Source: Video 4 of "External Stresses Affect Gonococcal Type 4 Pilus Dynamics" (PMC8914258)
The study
The authors fluorescently label type 4 pili, thin surface filaments that can elongate and retract, on living gonococci (round bacteria, single or in pairs). They measure pilus production, length and movement with and without external stresses such as antibiotics, hydrogen peroxide and acid.

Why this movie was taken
It is the typical example for hydrogen peroxide. Left panel: control. Right panel: cells given 2 mM H2O2 for 15 min after labelling. (The supplement's legend says "azithromycin treated" for the right panel, apparently a copying error; the label in the frames reads H2O2.) Strain Ng226 has a cysteine in the major pilin PilE, which binds the dye Alexa Fluor 488 maleimide. White signal is labelled pilin, in the pili and also in the cell envelope, so cell bodies are very bright. Cells lie between glass and an agar pad; spinning disc confocal, 0.05 s between frames, playback 3x real time. Scale bars 2 µm.

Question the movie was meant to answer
How do the number, length and movement of pili compare between control and H2O2-treated cells?

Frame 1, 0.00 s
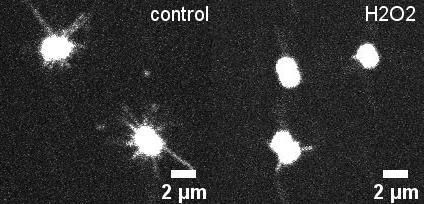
These gonococci carry type 4 pili, which each cell uses to crawl, cling to its neighbours and take up DNA. In work on this species, each pilus is a helical polymer of PilE drawn from a pool in the inner membrane. The PilF ATPase drives elongation out through the PilQ pore, and the PilT ATPase drives retraction [PMC3691265], which returns subunits to the pool for reuse. Labelled pilin can therefore reappear in new pili, and the number of pili reflects the balance between the two motors and the available pilin. The experiment asks whether 15 min of peroxide, an oxidant like that released by neutrophils, shifts this balance.

Both control cells are heavily piliated: short fibres fringe their surfaces, and a few longer ones reach roughly 3 µm, one of them running off the panel. The three treated cells bear far fewer: one body is nearly smooth, one has a short stub, and one extends a side pilus, a shorter pilus at its lower end and a small bump, all under 1 µm. The faint streak in line with both left-hand treated bodies is probably camera smear, not a pilus. Their envelopes still hold abundant labelled pilin, so they have probably not simply lost their subunits, although the saturated signal prevents comparing amounts. Peroxide may favour retraction or hinder elongation, but pili could also have been shed or lie out of focus. One frame cannot show movement.

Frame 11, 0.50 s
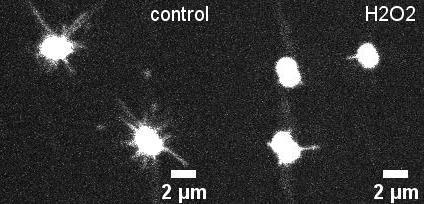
Peroxide has not stopped the pilus motors. On the right-hand treated cell the short stub lengthens by about 0.35 µm, near 0.7 µm/s, and on the lower treated cell the side pilus gains about 0.45 µm, near 0.9 µm/s. That cell's other short pilus shrinks by a similar amount to a small bump, most likely by retraction, although tilting out of focus is possible. Such growth needs working PilF, available pilin and cellular energy, so a general collapse of energy supply or assembly looks unlikely in these cells.

The control cells use the same cycle at more sites: the upper one extends a pilus of about 1 µm from its fringe, and the lower one lengthens one pilus while a long one on its other side shortens by at least 0.5 µm. The treated cells probably start pili less often or retract them sooner, since they assemble them at about the speed of the controls, but half a second cannot separate these.

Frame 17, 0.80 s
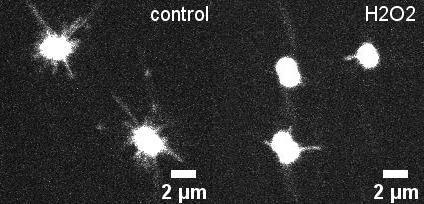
The treated cells keep building pili at a few sites, and even the nearly smooth one starts one: a stub at its lower end emerges from about 0.45 s and now stands about 0.3 µm out. On the lower one, the short pilus opposite the long side pilus grows by about 0.2 µm and a small bump rises from its top, while the side pilus gains only about 0.1 µm as it nears 1.5 µm. The right-hand cell's pilus lengthens by another 0.2 µm, still near 0.7 µm/s. Peroxide has therefore not blocked new outgrowth, although it may make it rarer and keep it short.

On the lower control cell, one long pilus shortens by about 0.4–0.5 µm, near 1.5 µm/s, which fits PilT-driven retraction, while the opposite one extends by a smaller amount. A shorter neighbour beside that one fades within about 0.15 s. This is faster than the 1–2 µm/s known for gonococcal retraction [PMC3691265], so it more likely swung out of focus or joined the neighbouring pilus.

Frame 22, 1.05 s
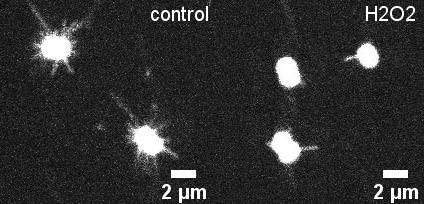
Peroxide-treated cells can also pull pili in, so both halves of the motor cycle still work. On the lower treated cell the side pilus, which had been growing, now reverses and loses about 0.2 µm, the opposite pilus shortens by about 0.2 µm, and the small top bump shrinks back. Outgrowth giving way to shortening suggests PilT took over from PilF at the side pilus, although tilt could explain the tiny bump. Such short-lived growth would keep a cell sparsely piliated, but one reversal cannot show that peroxide favours it. The right-hand cell's pilus stops growing at about 1 µm and swings slightly, and the nearly smooth cell keeps its short stub.

The lower control cell shortens its right-hand pilus by about 0.5 µm, near 2 µm/s, while its opposite long pilus barely changes, so each pilus seems to switch independently. The upper control cell shortens one pilus by about 0.4 µm as a neighbour sharpens and lengthens slightly.

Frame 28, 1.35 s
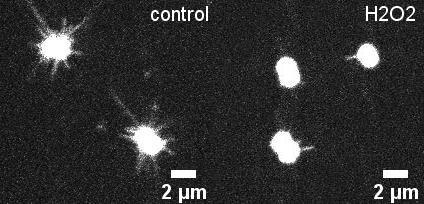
The treated lower cell withdraws one pilus while starting another right beside it. Its side pilus loses another 0.3 µm, a little over 1 µm/s, and the opposite short pilus shrinks to little more than a bump on the envelope. Continued shortening strengthens the case that PilT, rather than tilt, has been pulling in the side pilus. From about 1.15 s a new stub rises next to it to about 0.2 µm, so PilF-driven assembly can still begin after peroxide. The right-hand cell's pilus straightens and begins to retract, losing about 0.15 µm, and the nearly smooth cell's stub shortens slightly.

The control cells offset retraction with outgrowth at more sites. The upper cell shortens one lower pilus by about 0.5 µm while its neighbour lengthens slightly and a new short pilus emerges from its side. The lower cell pulls in its right-hand pilus by about 0.5 µm as another extends by a similar amount on the opposite side; its long pilus hardly changes. This fits less frequent initiation after peroxide, perhaps from fewer active pilus machines, but the interval is too short to establish rates.

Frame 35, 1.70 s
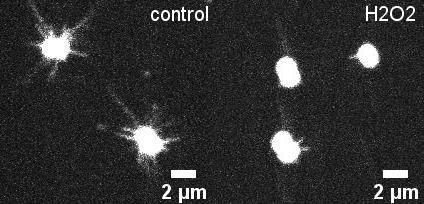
Treated cells now mostly reel pili in while one new pilus keeps growing. The right-hand cell's pilus shortens by about 0.25 µm, near 0.7 µm/s, and the lower cell's side pilus loses about 0.35 µm, near 1 µm/s. Both fit PilT retraction. As the side pilus shrinks, the stub beside it gains about 0.3 µm and reaches about 0.5 µm, so neighbouring machines on one treated cell run in opposite directions. The nearly smooth cell draws its stub back almost to the envelope.

The control cells run more of these cycles at once. The upper cell withdraws a short lower pilus into its body within about 0.25 s, while its side pilus gains roughly 0.4 µm. The lower cell extends pili on opposite sides by about 0.3–0.4 µm each, and its long pilus barely changes. Fewer active sites still suggest peroxide mainly reduces the number of working pili, though few events support this.

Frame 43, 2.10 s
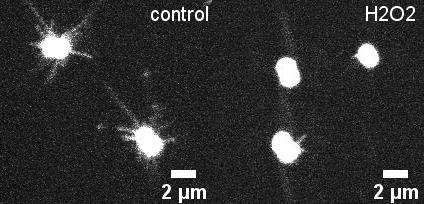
The sparsely piliated treated cells still run extension and retraction side by side, so peroxide has not locked them into retraction. On the lower cell, the new pilus grows by about 0.3 µm, near 0.8 µm/s, while the neighbouring side pilus loses about 0.35 µm and nearly vanishes. The cell can therefore still elongate a pilus, probably through PilF, while PilT empties an adjacent site. The right-hand cell's pilus shortens by roughly 0.25 µm to a stub. The faint haze in line with the two left-hand treated bodies has swept across their width and returned to its start in step in every gap, so it is camera smear and hides no long pili that can be counted.

Control cells again use more sites. The upper cell extends its side pilus by about 0.4 µm and starts a short pilus beside its lower one. The lower cell lengthens a left pilus by about 0.3 µm while the one next to it and its right-hand pilus each lose about 0.3–0.4 µm. Pilus number remains the clearest difference.

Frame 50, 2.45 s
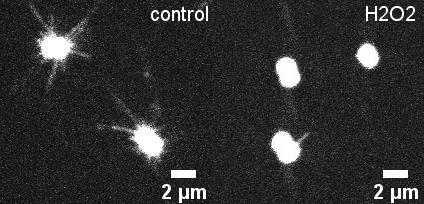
Treated cells have now carried pili through growth and almost complete withdrawal, showing how a cell with working motors can become nearly bare. The right-hand cell's pilus grew until about 0.95 s and has since shortened steadily at about 0.65 µm/s, leaving only a slight bump. The lower cell's old side pilus also vanishes, probably pulled in by PilT, while its neighbour gains roughly 0.25 µm and reaches about 1 µm. With no replacement on the right-hand cell, infrequent initiation remains a good explanation, although pili above or below focus would be missed.

Control cells lose pili too, but others persist. The lower cell withdraws its right-hand pilus, and one of two fibres on the opposite side disappears as the other extends about 0.4 µm. The upper cell lengthens a lower pilus by about 0.5 µm, mostly by 2.30 s, while its side pilus grows slightly and then shortens. That turn suggests PilF giving way to PilT within a fraction of a second.

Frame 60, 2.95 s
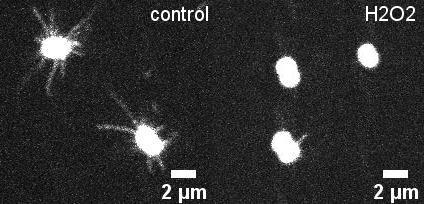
Initiation now separates the two conditions most clearly. The lower control cell, which had just lost pili, sprouts several short ones from its lower end and right side from about 2.60 s, reaching roughly 0.5–1 µm. The upper one lengthens its young pilus beside the long lower pilus by about 0.4 µm, while its side pilus shortens by about 0.5 µm. Retracting some pili while starting others probably keeps these cells piliated, with returned pilin available for reuse. The lower cell's left pilus extends until it meets a stationary speck by about 2.75 s, which now looks like its tip.

The right-hand treated cell's last bump merges with the envelope by about 2.7 s and nothing replaces it. The lower one's remaining pilus peaks at about 1.1 µm near 2.6 s, then shortens by about 0.2 µm, so it too turns from PilF-driven growth to withdrawal. No treated cell clearly starts a pilus. Low initiation therefore looks more likely, but a few cells over half a second cannot establish its rate.

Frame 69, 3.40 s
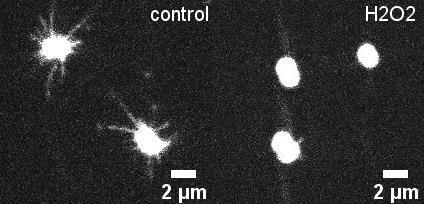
The treated lower cell withdraws its last clear pilus, leaving all three treated cells nearly bare in focus. That pilus loses about 0.4 µm at a steady 0.8–0.9 µm/s, which fits continued PilT retraction. Only a low bump, about 0.2 µm high, forms lower on the same side, so treated machines may start pili that barely leave the envelope. The right-hand and nearly smooth cells stay bare.

The control cells keep trading pili. The lower one extends its upper-right pilus by about 0.4 µm and one lower pilus by about 0.5 µm, while the adjacent lower pilus shrinks by about 0.6 µm. The upper one pulls in its upper-left pilus by roughly 0.9 µm, near 2 µm/s, as its upward neighbour lengthens. Adjacent pili moving in opposite directions again point to local control of each machine.

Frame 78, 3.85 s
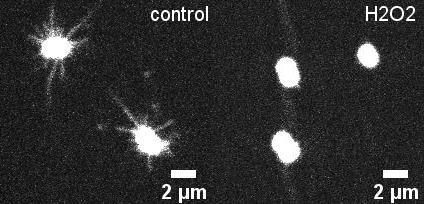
The treated cells withdraw what they have, but one starts a small new pilus. The lower one's remaining pilus loses another 0.4 µm and is left as a slight bump, probably pulled in by PilT, and the right-hand cell has been bare for more than a second. At the lower end of the nearly smooth cell, a stub emerges from about 3.5 s and reaches about 0.2 µm. This is that cell's second start, so it can still initiate pili, but both have stayed very short.

The lower control cell pulls its left pilus in by about 0.6 µm, mostly after 3.60 s, leaving the stationary speck behind. The speck is therefore probably debris or a shed fragment on the surface that the pilus had reached, not its tip. Its lower pilus also shortens by about 0.6 µm while its upper-right one gains roughly 0.4 µm. The upper control cell extends its lower and right-hand pili by about 0.4–0.5 µm each. Retraction continues in both conditions, but the controls offset it far more fully.

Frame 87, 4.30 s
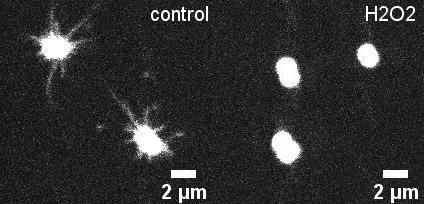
The control cell recycles its pili at many sites at once. On the lower control cell, the upper-right pilus shortens by about 0.7 µm, near 1.5 µm/s, while the left and lower pili each lose roughly 0.6 µm; all fit PilT-driven retraction. It offsets these losses by lengthening a small stub on its upper side by about 0.6 µm, toward the stationary speck beyond it. Its right-hand pilus also appears to extend, though its base is out of focus, so tilt may contribute. The upper control cell's long lower pilus mainly bends, with little change in length.

The treated cells do far less. The lower one's last bump merges with the envelope by about 4.05 s, and the nearly smooth cell's stub holds at about 0.25 µm without extending. The right-hand cell remains bare. A pilus that starts but stalls this short adds almost no reach, so short growth phases as well as few starts may keep treated cells bare.

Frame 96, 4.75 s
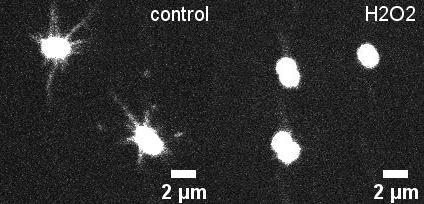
Treated cells still start pili, but only as stubs. On the lower one, a new stub emerges from its lower left side from about 4.4 s and reaches about 0.3 µm, near 0.7 µm/s, while the nearly smooth cell's stub shrinks by about 0.1 µm. Both halves of the cycle therefore still run several seconds into the movie, at single sites. The right-hand cell starts nothing.

The control cells keep turning over longer pili. The lower one extends a pilus from its lower left side by about 0.5–0.6 µm while withdrawing one at its lower right end, mostly after 4.50 s. The upper one shortens its small lower pilus by roughly 0.5 µm, probably through PilT, and lengthens an upward pilus by about 0.6 µm, as its long lower pilus straightens with little length change. The lower cell's right-hand pilus has a gap at its base while its outer segment stays put, so its middle has probably dipped out of focus.

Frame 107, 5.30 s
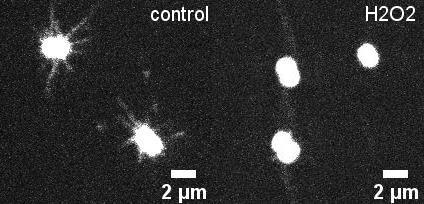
The control cells keep exchanging pili, while the treated lower cell's single stub stalls. The upper control cell starts a pilus at its lower right from about 4.95 s and extends it to about 0.5 µm, a little over 1 µm/s, as its long lower pilus loses about 0.4 µm. The lower one's long left pilus shortens by about 0.6 µm in focus, and its lower-left pilus loses about 0.3 µm after 5.00 s, probably through PilT. Its right-hand pilus again joins the envelope while its tip stays put, which fits a focus change at its base rather than shedding.

The treated lower cell's stub gains only about 0.1 µm and then holds near 0.35 µm, and the nearly smooth cell's stub is drawn in by about 4.95 s. The right-hand cell stays bare. Growth in the treated cells therefore begins at normal-looking sites but stops within about a third of a micrometre, which would leave little pilus available for attachment.

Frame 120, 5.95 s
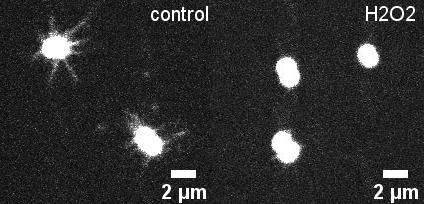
The control cells keep building some pili while pulling in others. The upper one steadily extends its lower-right pilus by about 0.9 µm, roughly 1.4 µm/s, so the site that started this pilus at 4.95 s has sustained PilF-driven growth for about a second. Meanwhile, its long lower pilus loses about 0.8 µm and its upward pilus about 0.7 µm, both mostly after 5.50 s and probably through PilT.

The lower control cell's long left pilus shortens by about 1 µm, almost all after 5.60 s, leaving a blurred tuft of short fibres. At nearly 3 µm/s this exceeds usual retraction, so tilting or swinging out of focus probably contributes. Its right-hand pilus barely changes length.

The treated lower cell's stub holds near 0.35 µm until about 5.75 s and then begins to shorten. From about the same time, a second stub of about 0.15 µm appears on its right side. One site closing as another opens resembles the control cycle, but with pili several times shorter.

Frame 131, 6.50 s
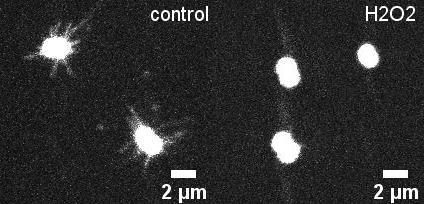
The upper control cell redistributes its pili rather than simply losing them. Its two lower pili each shorten by about 0.6 µm, mostly after 6.15 s, and its right-hand pilus loses about 0.6 µm, at speeds that fit PilT-driven retraction. The lower-right pilus has therefore reversed after about a second of growth. Over the same interval, a left pilus extends by about 0.6–0.8 µm, a little over 1 µm/s, and a short pilus appears beside the upward one, so assembly continues at other sites.

The lower control cell's blurred tuft resolves into a distinct pilus again, supporting a swing through focus as part of its earlier apparent shortening. A lower pilus also lengthens or sharpens.

The treated lower cell draws in its lower-left stub over about half a second, probably through PilT, while the stub on its right side rises to only about 0.2 µm. The other two treated cells stay bare.

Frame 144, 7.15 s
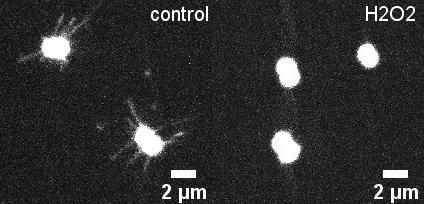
The upper control cell is shifting its pili from its lower side to its upper and left sides. The two lower pili shrink mostly after 6.60 s: one vanishes and the other is left as a stub, probably through PilT, although the vanished one blurs as it goes, so tilt may add to its speed. The short right-hand pilus also disappears. Meanwhile, the upward pili lengthen by about 0.4–0.5 µm and the left one by roughly 0.5 µm, at speeds that fit PilF-driven assembly.

The lower control cell extends its lower-left pilus by about 0.8 µm, near 1.2 µm/s, and a short pilus appears beside it. Its right-hand pilus mainly sharpens, with little tip movement.

The treated lower cell withdraws the small stub on its right side, and none of the three carries a pilus longer than about 0.2 µm. Few starts and early withdrawal together leave these cells almost smooth.

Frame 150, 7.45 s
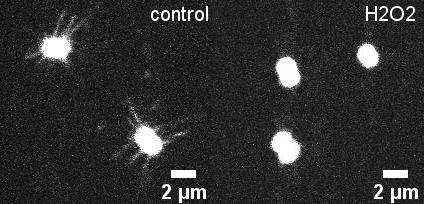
The upper control cell reverses its left pilus, so this site, like the lower-right one earlier, turns from sustained growth to withdrawal. The pilus loses about 0.5 µm, near 1.5 µm/s, which fits PilT taking over after more than a second of PilF-driven assembly. The cell's remaining lower stub also shrinks to the envelope, while its leftmost upward pilus gains roughly 0.3 µm, at about 1 µm/s. Assembly is therefore still offsetting part of the loss, and the cell stays piliated mainly on its upper side.

The lower control cell mostly holds its pili. Its long upper-left pilus keeps its length until 7.40 s and then dims only at the outer part, so it more likely tilted than retracted, and a short lower-left pilus sharpens.

At the lower end of the treated lower cell a small projection of about 0.2–0.3 µm rises, probably another short-lived start, though smear along that side makes it less certain. The other two treated cells stay smooth.

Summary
Gonococci keep themselves piliated by continual turnover. In earlier work, PilF drives assembly of PilE into pili, and PilT drives retraction [PMC3691265], returning subunits to the membrane for reuse. Motors are not labelled here, so I infer their roles from length changes.

The two control cells ran this cycle at many sites throughout. Adjacent pili often moved in opposite directions, and single sites reversed: the upper cell's lower-right pilus grew from 4.95 to about 6.0 s, then shortened. By 7.15 s that cell carried pili mainly on its upper and left sides.

The three peroxide-treated cells began with few pili. Those on the right-hand and lower cells grew until about 0.8–1.0 s and were then drawn in; a new pilus on the lower cell grew from about 1.2 to 2.6 s and was gone by about 4.05 s. The right-hand cell lost its only pilus by about 2.7 s and stayed bare. The nearly smooth cell put out two stubs (about 0.5–1.9 and 3.5–4.9 s), and the lower cell started others at about 4.4 and 5.75 s, all 0.4 µm or less. Starting thus continued, but it was rare and growth stopped early.

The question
Number differs clearly: each control cell shows about seven or eight outgrowths at once and more than 15 new ones in 7.5 s, whereas the treated cells average about two on the lower cell and fewer than one on each of the others. New outgrowths after the start number none on the right-hand cell, two on the nearly smooth one and roughly five on the lower one. Treated pili reach at most about 1.5 µm and later stay under 0.4 µm, against about 3 µm in controls. The faint long streaks by the treated cells are camera smear: they match the cells' width and sweep across it every 1.5 s, so they are not counted. Elongation is similar, about 0.8 µm/s on three treated pili and 0.9–1.1 µm/s in controls. Retraction looks slower, about 0.8 µm/s on four treated pili against 1.3–1.5 µm/s in controls. Five cells, one focal plane and 7.5 s cannot establish population averages, and another movie of this study shows a few almost bare cells among piliated ones in a field with no stated treatment, so some difference could be cell-to-cell variation.

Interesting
Treated cells completed cycles but rarely restarted them, and their later pili stalled as stubs. Peroxide may limit initiation, perhaps through fewer active machines, or end growth early; light exposure could add oxidative stress. Confidence is moderate for the pattern, low for cause. Test by counting births and growth durations in many cells, with and without pilT, at several light doses.

Retraction in the treated cells was slower by about 40%. In gonococci, loss of proton motive force switches retraction from about 2 to 1 µm/s [PMC3691265], so peroxide may partly drain it. Confidence is low with four pili. Test by measuring membrane potential and pilus speed together. The loss may also matter for survival, since non-piliated gonococci are more easily killed by peroxide [PMC9246397].

Control pili on one cell switch independently, and the upper cell's piliated side shifted within seconds. Each machine may be controlled locally while sharing a pilin pool. I am fairly confident of the independence, less of the shift. Test with fast volumetric imaging and tagged PilF, PilT and PilQ.

